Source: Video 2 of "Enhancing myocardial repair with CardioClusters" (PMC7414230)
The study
The authors isolate three interstitial cell types from human heart tissue, c-Kit+ cardiac interstitial cells (cCICs), endothelial progenitor cells (EPCs) and mesenchymal stem cells (MSCs), culture them together as scaffold-free 3D aggregates called CardioClusters, and test these in culture and in infarcted mouse hearts.

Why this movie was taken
In the usual protocol cCICs and MSCs are seeded first in ultra-low attachment round-bottom wells and EPCs are added 24 h later. Here the order is changed: cCICs and EPCs are plated first and MSCs are added afterwards. Time-lapse of live cells, transmitted light overlaid with fluorescence. Lentiviral tags mark each type, and the paper's colours are green for cCICs (eGFP), blue for EPCs (mOrange, false colour) and red for MSCs (Neptune). The colour key is taken from the paper's figures; the movie itself has no key. Single panel, 151 frames. The printed clock runs from 2/18/2015 8:16:20 PM to 2/19/2015 4:16:22 PM, about 20 h, so about 8 min per frame if evenly spaced. No readable scale.

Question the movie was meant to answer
When the seeding order is changed, how do the three cell types arrange themselves over time?

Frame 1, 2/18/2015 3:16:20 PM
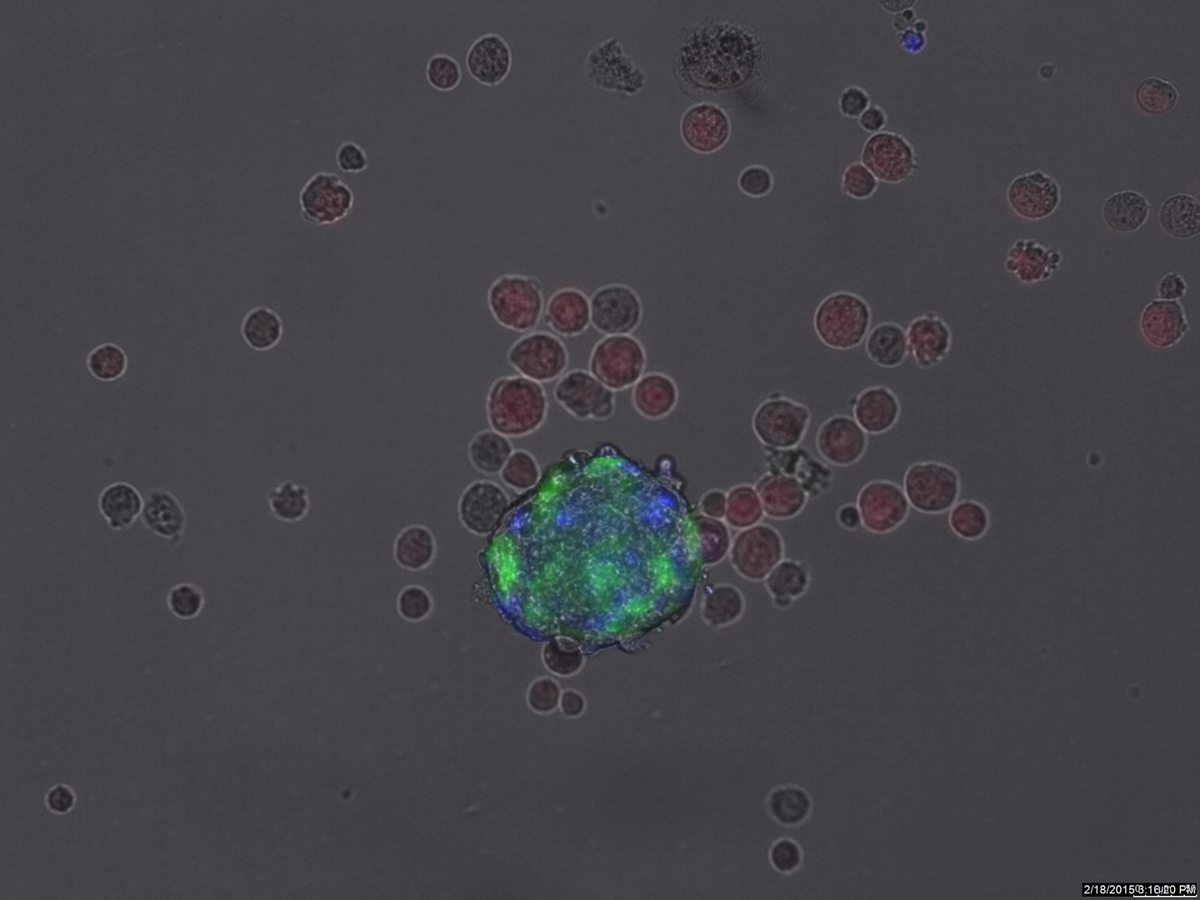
The system is a scaffold-free cardiac microtissue assembling from human heart interstitial cells. On an ultra-low attachment surface the cells cannot get traction from the substrate, so they can spread and pull only on one another. In other spheroids, cadherins and integrin-bound matrix hold cells together while actomyosin tension compacts and rounds the mass, and differences in adhesion and tension can sort cell types into core and shell. Reversing the order asks whether late MSCs stay on the surface, enter the aggregate or displace its cells, in other words whether position reflects arrival time or cell identity.

The cCICs and EPCs have already formed one compact, nearly round aggregate with a few cells bulging from its edge. Bright eGFP and mOrange patches are interspersed, both reaching the rim, so no clear core and shell is evident, although the overlaid signal cannot resolve depth. The MSCs look newly added: Neptune-positive cells lie scattered, rounded and mostly single or loosely touching, and a few contact the aggregate without flattening onto it. Neptune varies, and similar cells with little signal are probably weakly expressing MSCs. Some loose cells are blebbed or ragged, suggesting damage or death, so perhaps not all can join.

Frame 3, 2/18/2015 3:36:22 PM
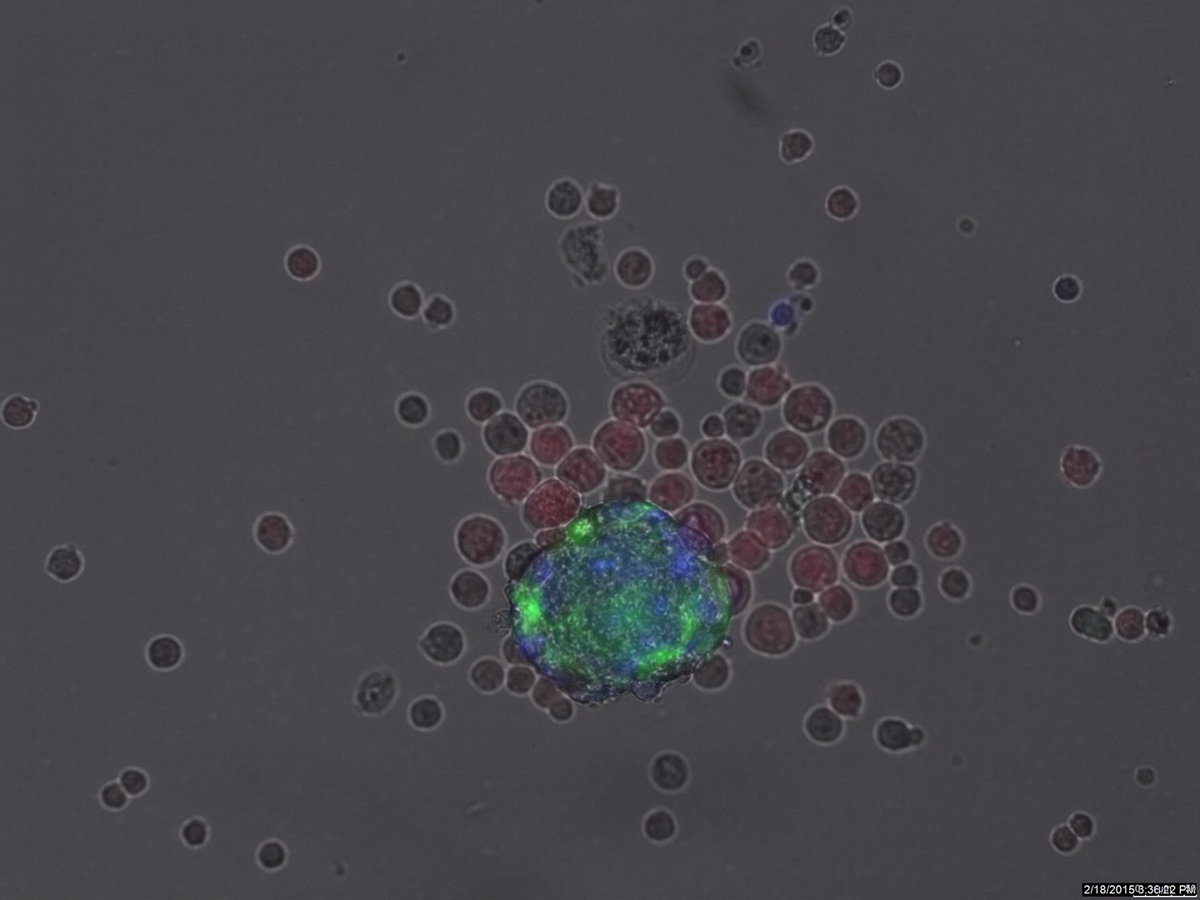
The late MSCs are being gathered against the existing aggregate, mostly by passive settling rather than by migration. Within 20 minutes a scattered population becomes a loose, one-sided crowd of Neptune-positive and dim round cells. Most of the approach comes in the first 10 minutes and slows once cells pack together. Ragged, probably dead bodies and a large granular body travel inward too, the latter by several cell diameters, and no cell shows a leading edge. That fits gravity sliding cells down the curved well floor, with non-adhesive plastic offering little grip, although convection could contribute.

Gathering creates the contacts that adhesion needs. A few MSCs now press against neighbours or overlap the rim, perhaps with early cadherin bonds, but most stay spherical, so firm attachment and actomyosin pulling are not yet evident. The aggregate shifts slightly yet keeps its size and mixed eGFP and mOrange pattern: MSCs have not visibly entered it or displaced its cells.

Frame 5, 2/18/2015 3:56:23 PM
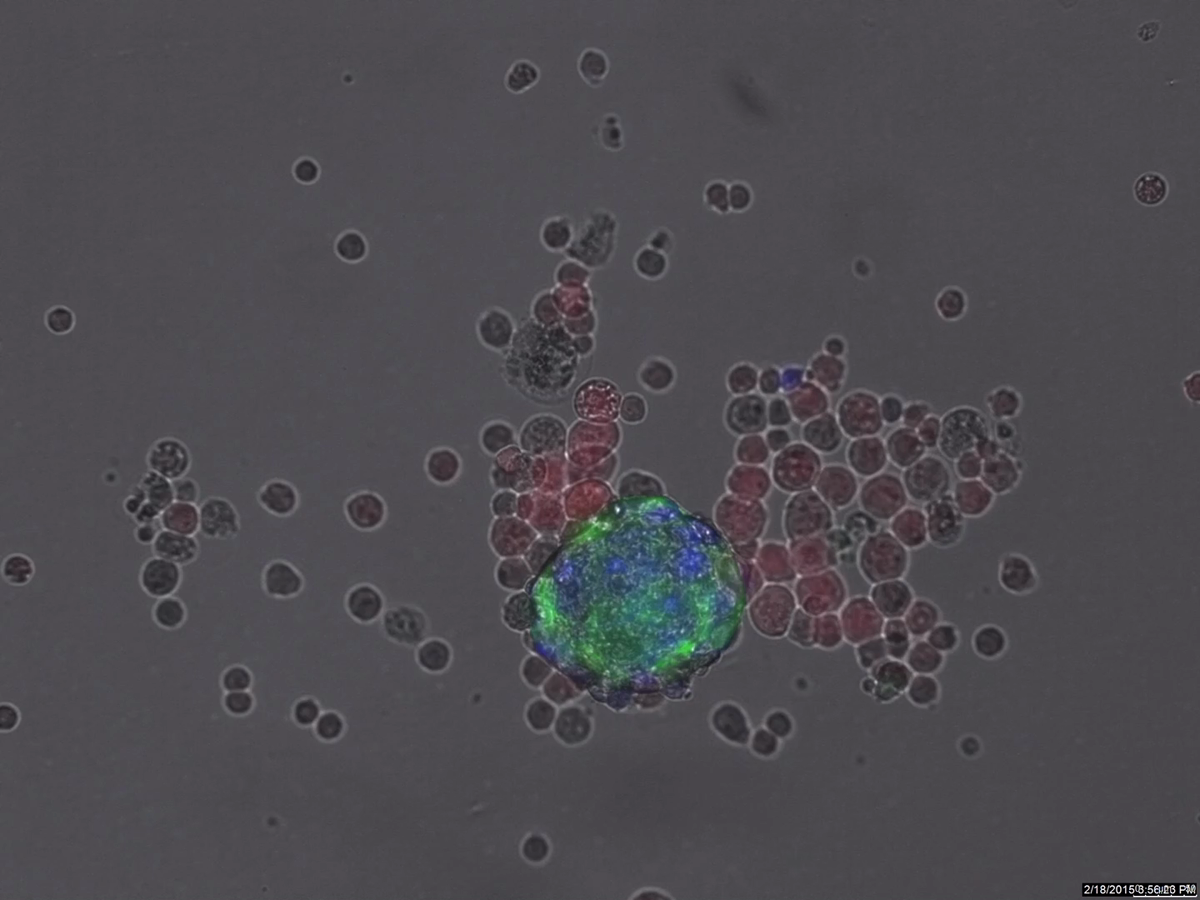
MSC contacts are becoming adhesive, and the gathered crowd now behaves as cohesive sheets rather than loose spheres. In the first 10 minutes it parts into two groups flanking the aggregate, and the gap between them widens afterwards. Within each group, round outlines give way to broader, straighter shared borders, while rows of cells stay joined around open holes. Passive settling alone should fill such gaps, so cells are probably forming cadherin bonds and shortening their contacts by actomyosin tension, pulling inward on each group. Flow or slight movement of the aggregate may have helped start the split.

MSCs also bind one another away from the aggregate: a separate clump, including Neptune-positive cells, comes into view, probably carried in partly assembled. Those at the rim press closer, and beside one group a compact eGFP patch in the aggregate becomes a streak along the edge, perhaps as surface cells stretch or rearrange. Still, cCICs and EPCs remain intermixed, and no MSC has clearly entered.

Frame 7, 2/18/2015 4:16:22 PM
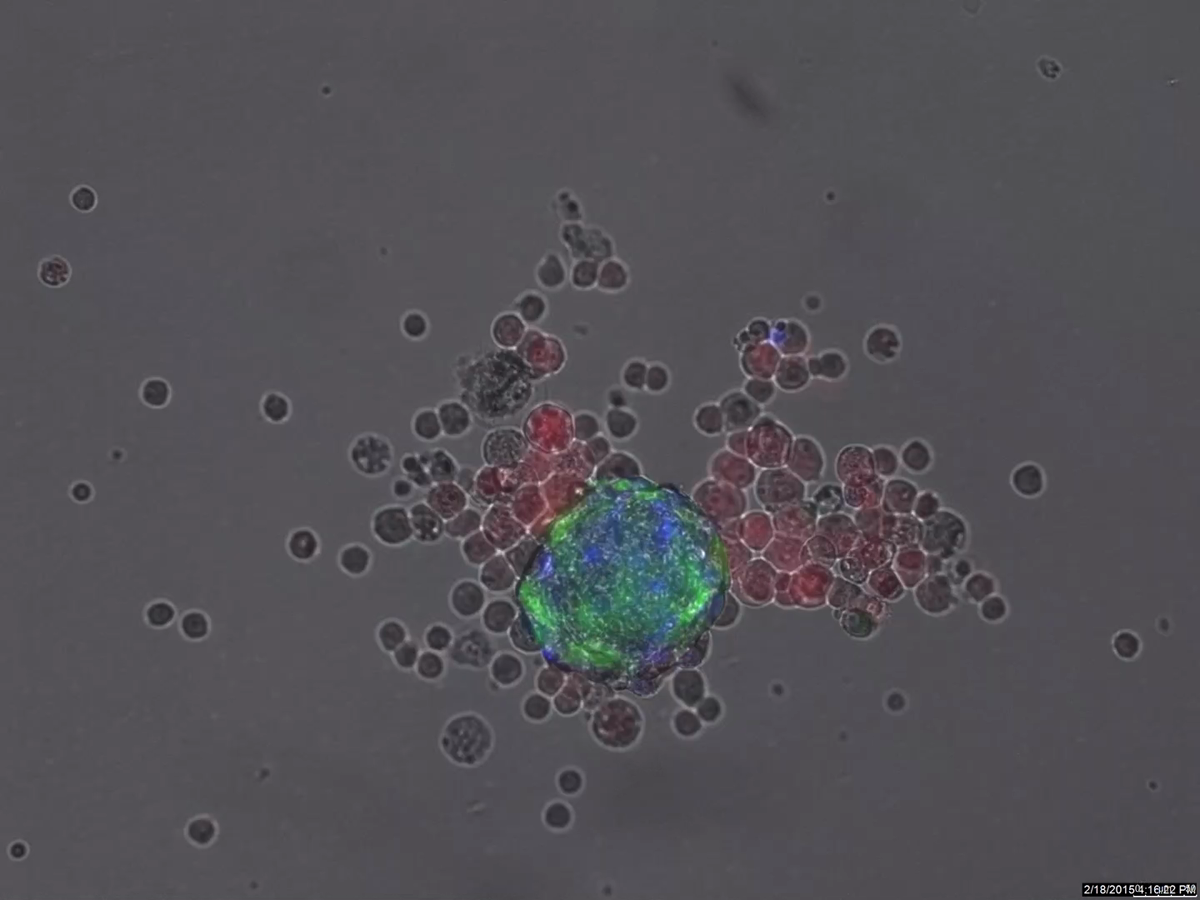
The MSC groups are shifting from single-layer sheets toward denser, probably multilayered tissue, which strengthens the case for active cohesion. On the larger side, rows that enclosed open holes draw together: some gaps persist after 10 minutes, but most are closed by 20. Neighbours now share polygonal borders, and cells overlap, notably in its outer half. Cadherin contacts under actomyosin tension would shorten free edges and lift cells over one another, although settling down the curved floor also crowds them. Cohesion is uneven: the upper corner, carrying a small mOrange-positive cell or fragment, pinches into a clump linked by only a thin chain of cells.

Recruitment continues from all around. The separate clump travels steadily inward and reaches the opposite group, while a large Neptune-positive cell arrives at the aggregate's far rim. The aggregate keeps its size and mixed eGFP and mOrange pattern, so late MSCs are building on its outside, with no clear entry.

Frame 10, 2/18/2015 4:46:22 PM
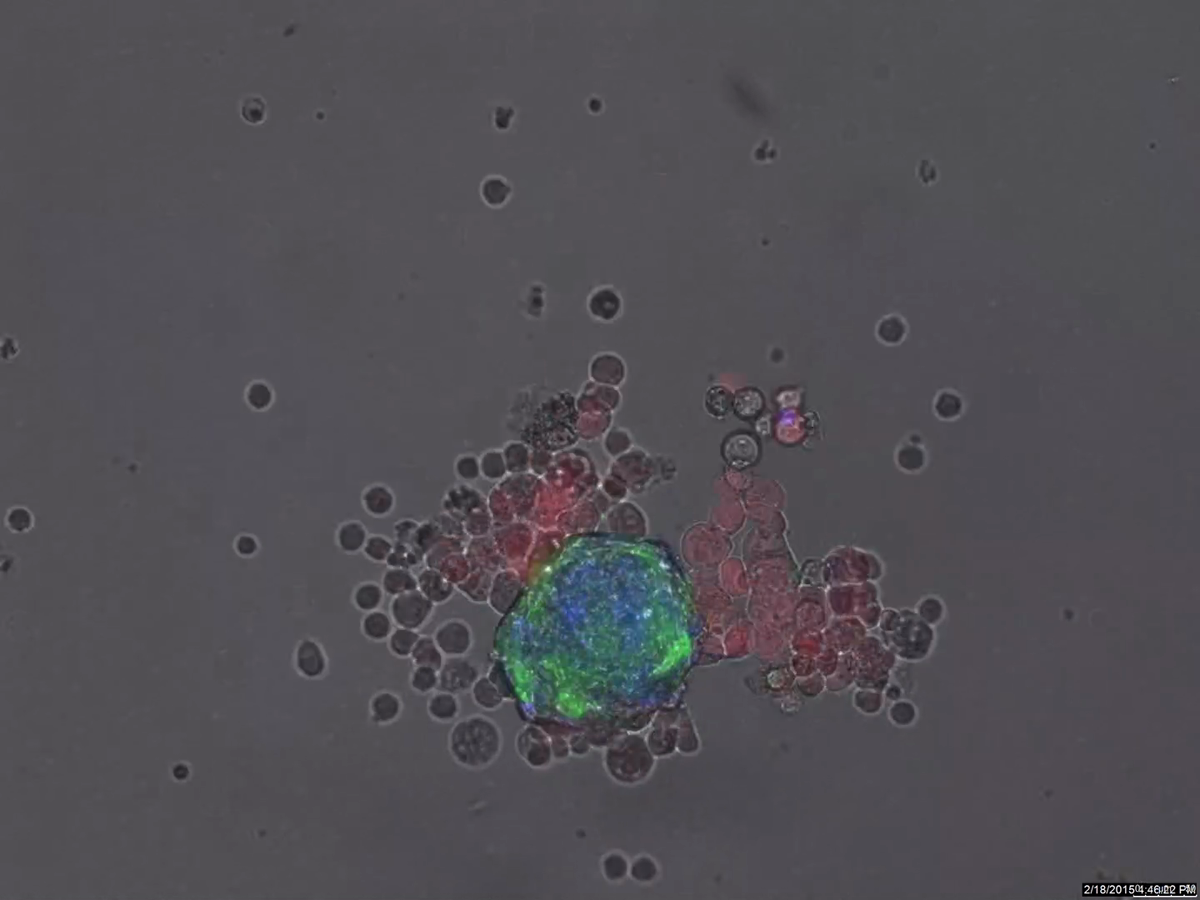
MSC cohesion is remodelling as well as growing. On the larger side, an opening reappears within 10 minutes, bounded by an arch of cells, so the earlier closure of holes was not lasting. The arch then collapses and the sheet narrows into a denser mass. Beside the aggregate, bright rims fade and round outlines merge as neighbours crowd together. Broadened cadherin contacts and cortical tension could do this, though cells lying at another height would also lose contrast. The links are weak and exchangeable: the mOrange-bearing clump moves inward, gains a short chain, then breaks up into several round cells beside it.

On the opposite side, the incoming chain and granular body pack closer. Several dim cells at the lower rim become wedge-shaped, suggesting that they now adhere to the aggregate. The aggregate shifts and turns more angular, perhaps tugged by its attachments or slightly rotated. Its mOrange looks more central and eGFP stronger near the rim, but this could be rotation, not sorting. MSCs remain outside.

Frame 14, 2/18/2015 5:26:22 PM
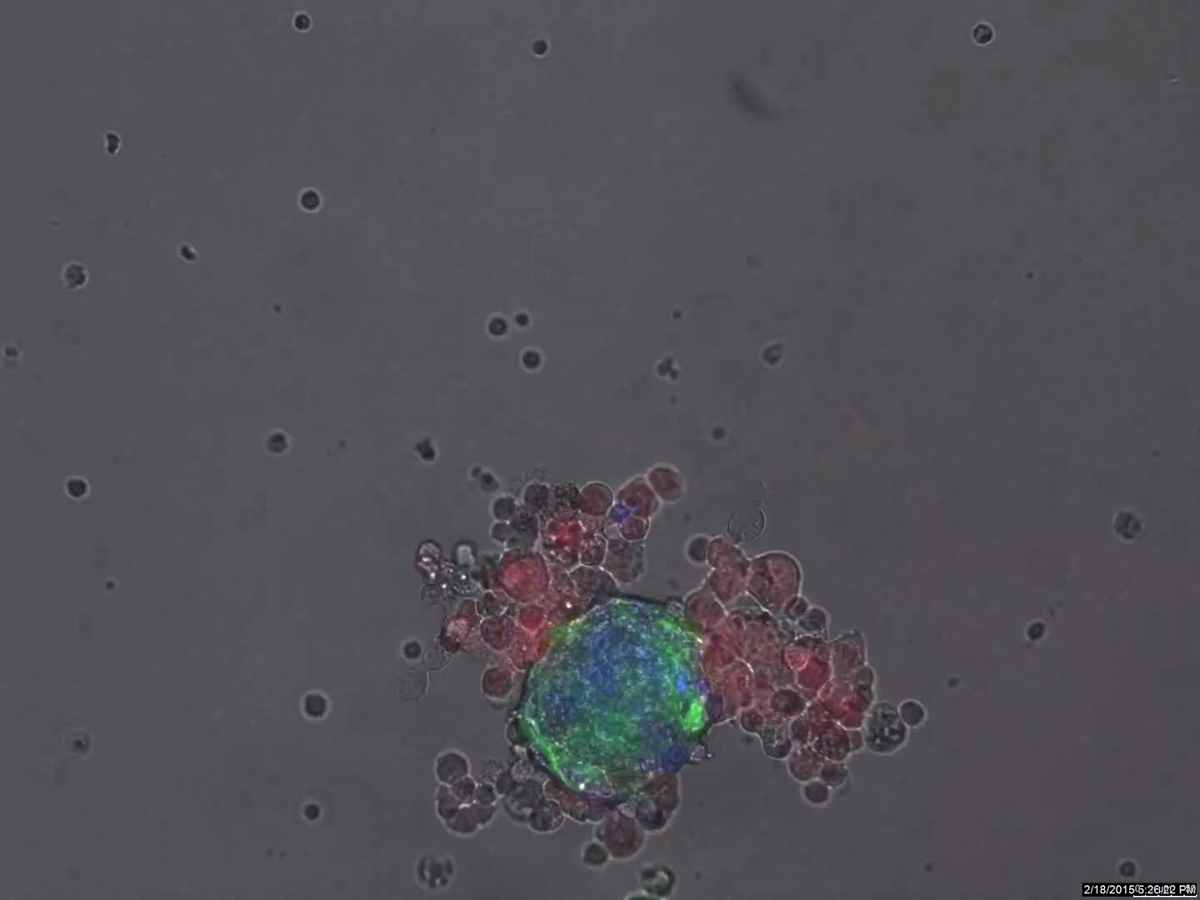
The two MSC groups make a multicellular bridge over one side of the aggregate, then lose it, so cohesion is real but individual links are still failing. Within the first 10 minutes, the small mOrange-positive cell and its neighbours join both groups in an arch around an open space. The arch persists for about 20 more minutes, then breaks in the last 10, leaving the mOrange-positive cell with one group. Tension from both groups pulling inward probably exceeded the strength of young cadherin contacts. Cell death may contribute: a nearly empty outline appears by the broken end, suggesting that a linking cell lysed, and another lies on the opposite flank.

The larger Neptune-positive group nevertheless packs closer against the rim, while on the other flank loose cells thin out beside a separate lower clump. The aggregate is rounder again, so its angular shape was temporary. mOrange patches also sit at its rim, weakening the earlier hint of central EPC sorting. MSCs remain outside.

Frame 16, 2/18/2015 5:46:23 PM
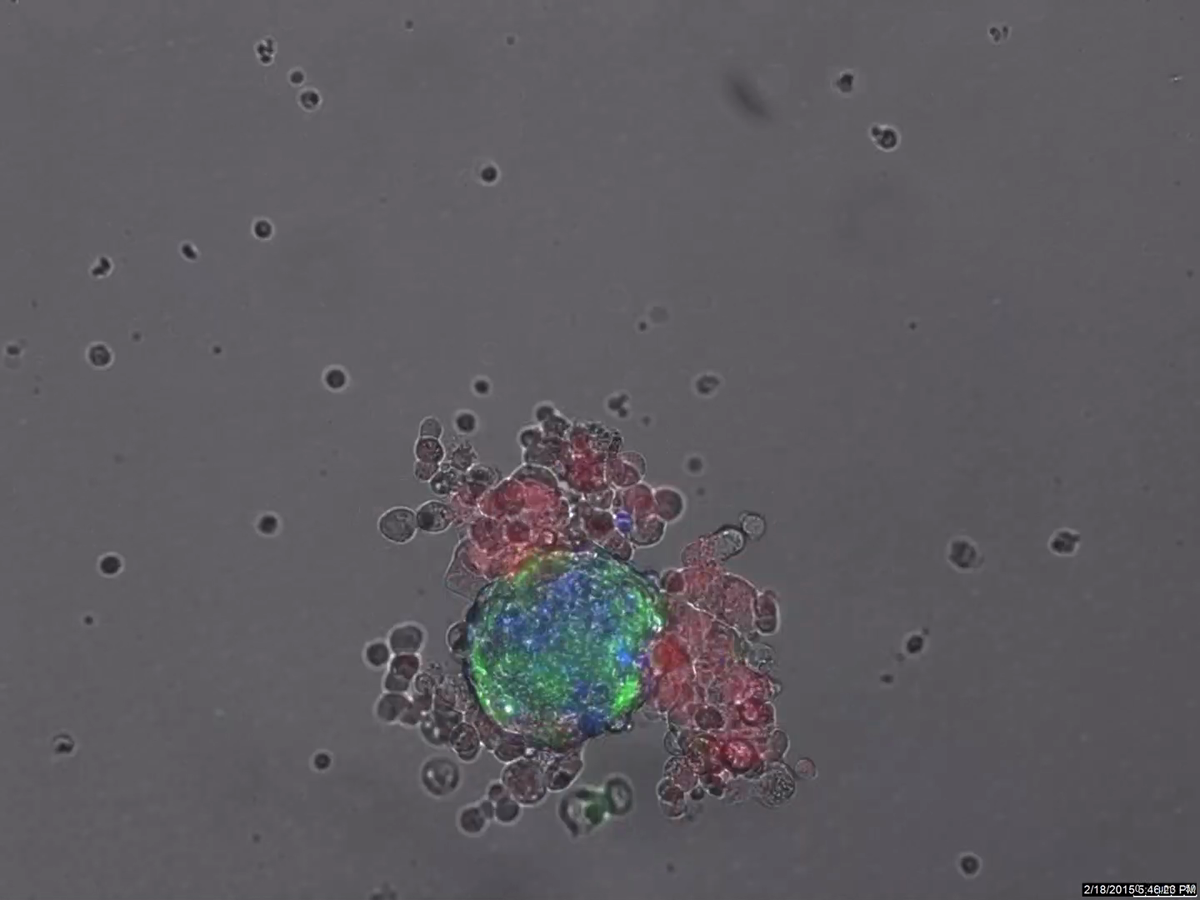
The MSC groups are now mechanically coupled to the aggregate. During these 20 minutes the whole assembly turns clockwise in the plane by roughly 20 to 30 degrees: eGFP and mOrange patches inside the aggregate and the MSC groups at its rim shift around together, instead of the core slipping past its coat. Heterotypic adhesion, probably cadherin-based, must therefore be carrying load. Flow or uneven pulling by the MSC groups could supply the torque.

The groups also compact as they turn. In the larger Neptune-positive group, round outlines give way to continuous tissue, with Neptune-rich cells broadly pressed on the rim. On the other side of the earlier break, the mOrange-bearing cells fold down toward the aggregate, though the bridge does not re-form. Peripheral cells remain round and loosely chained, and a blurred eGFP-positive pair, probably stray cCICs, approaches without joining. The aggregate keeps its size and mixed pattern; Neptune overlaps eGFP at one edge, but this could be overlying cells rather than entry.

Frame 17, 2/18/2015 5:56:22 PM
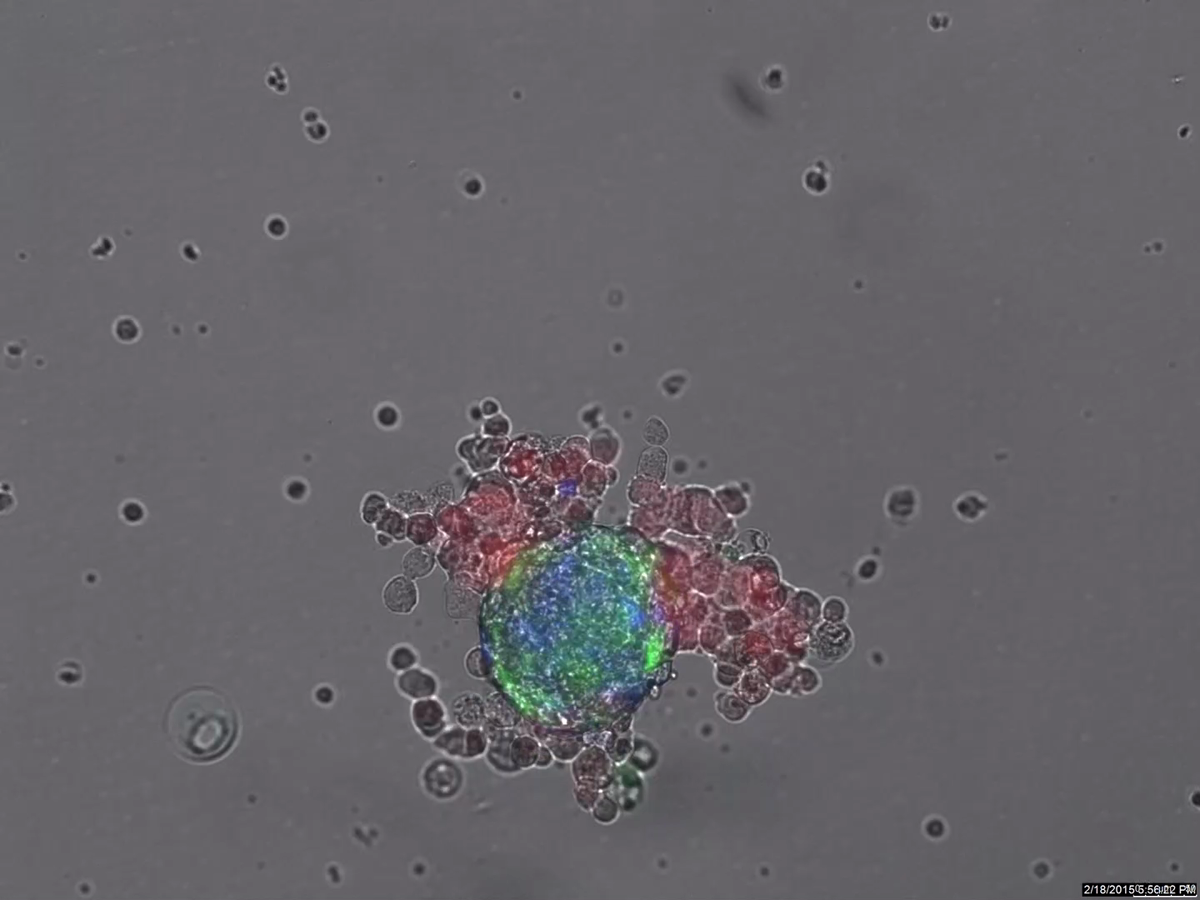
The MSC-coated aggregate now turns back counterclockwise by about 22 degrees in 10 minutes, undoing nearly all of its earlier clockwise turn. Founders and MSC groups rotate by the same angle, so MSC attachments still carry load. A reversal this quick probably reflects flow or changing pulls on a weakly anchored mass, rather than sustained cell-driven rotation.

Compaction has not advanced: the granular body remains about as far from the aggregate's centre, and round MSC outlines reappear in the larger Neptune-positive group. The earlier "continuous tissue" was therefore partly a focus or viewing effect, or contacts that have loosened again. A cleft also opens within that group, while on the opposite flank weakly Neptune-positive cells string into a single-file arc, still joined end to end. The stray eGFP pair now lies against a lower MSC clump, possibly captured. cCICs and EPCs remain intermixed, with MSCs outside.

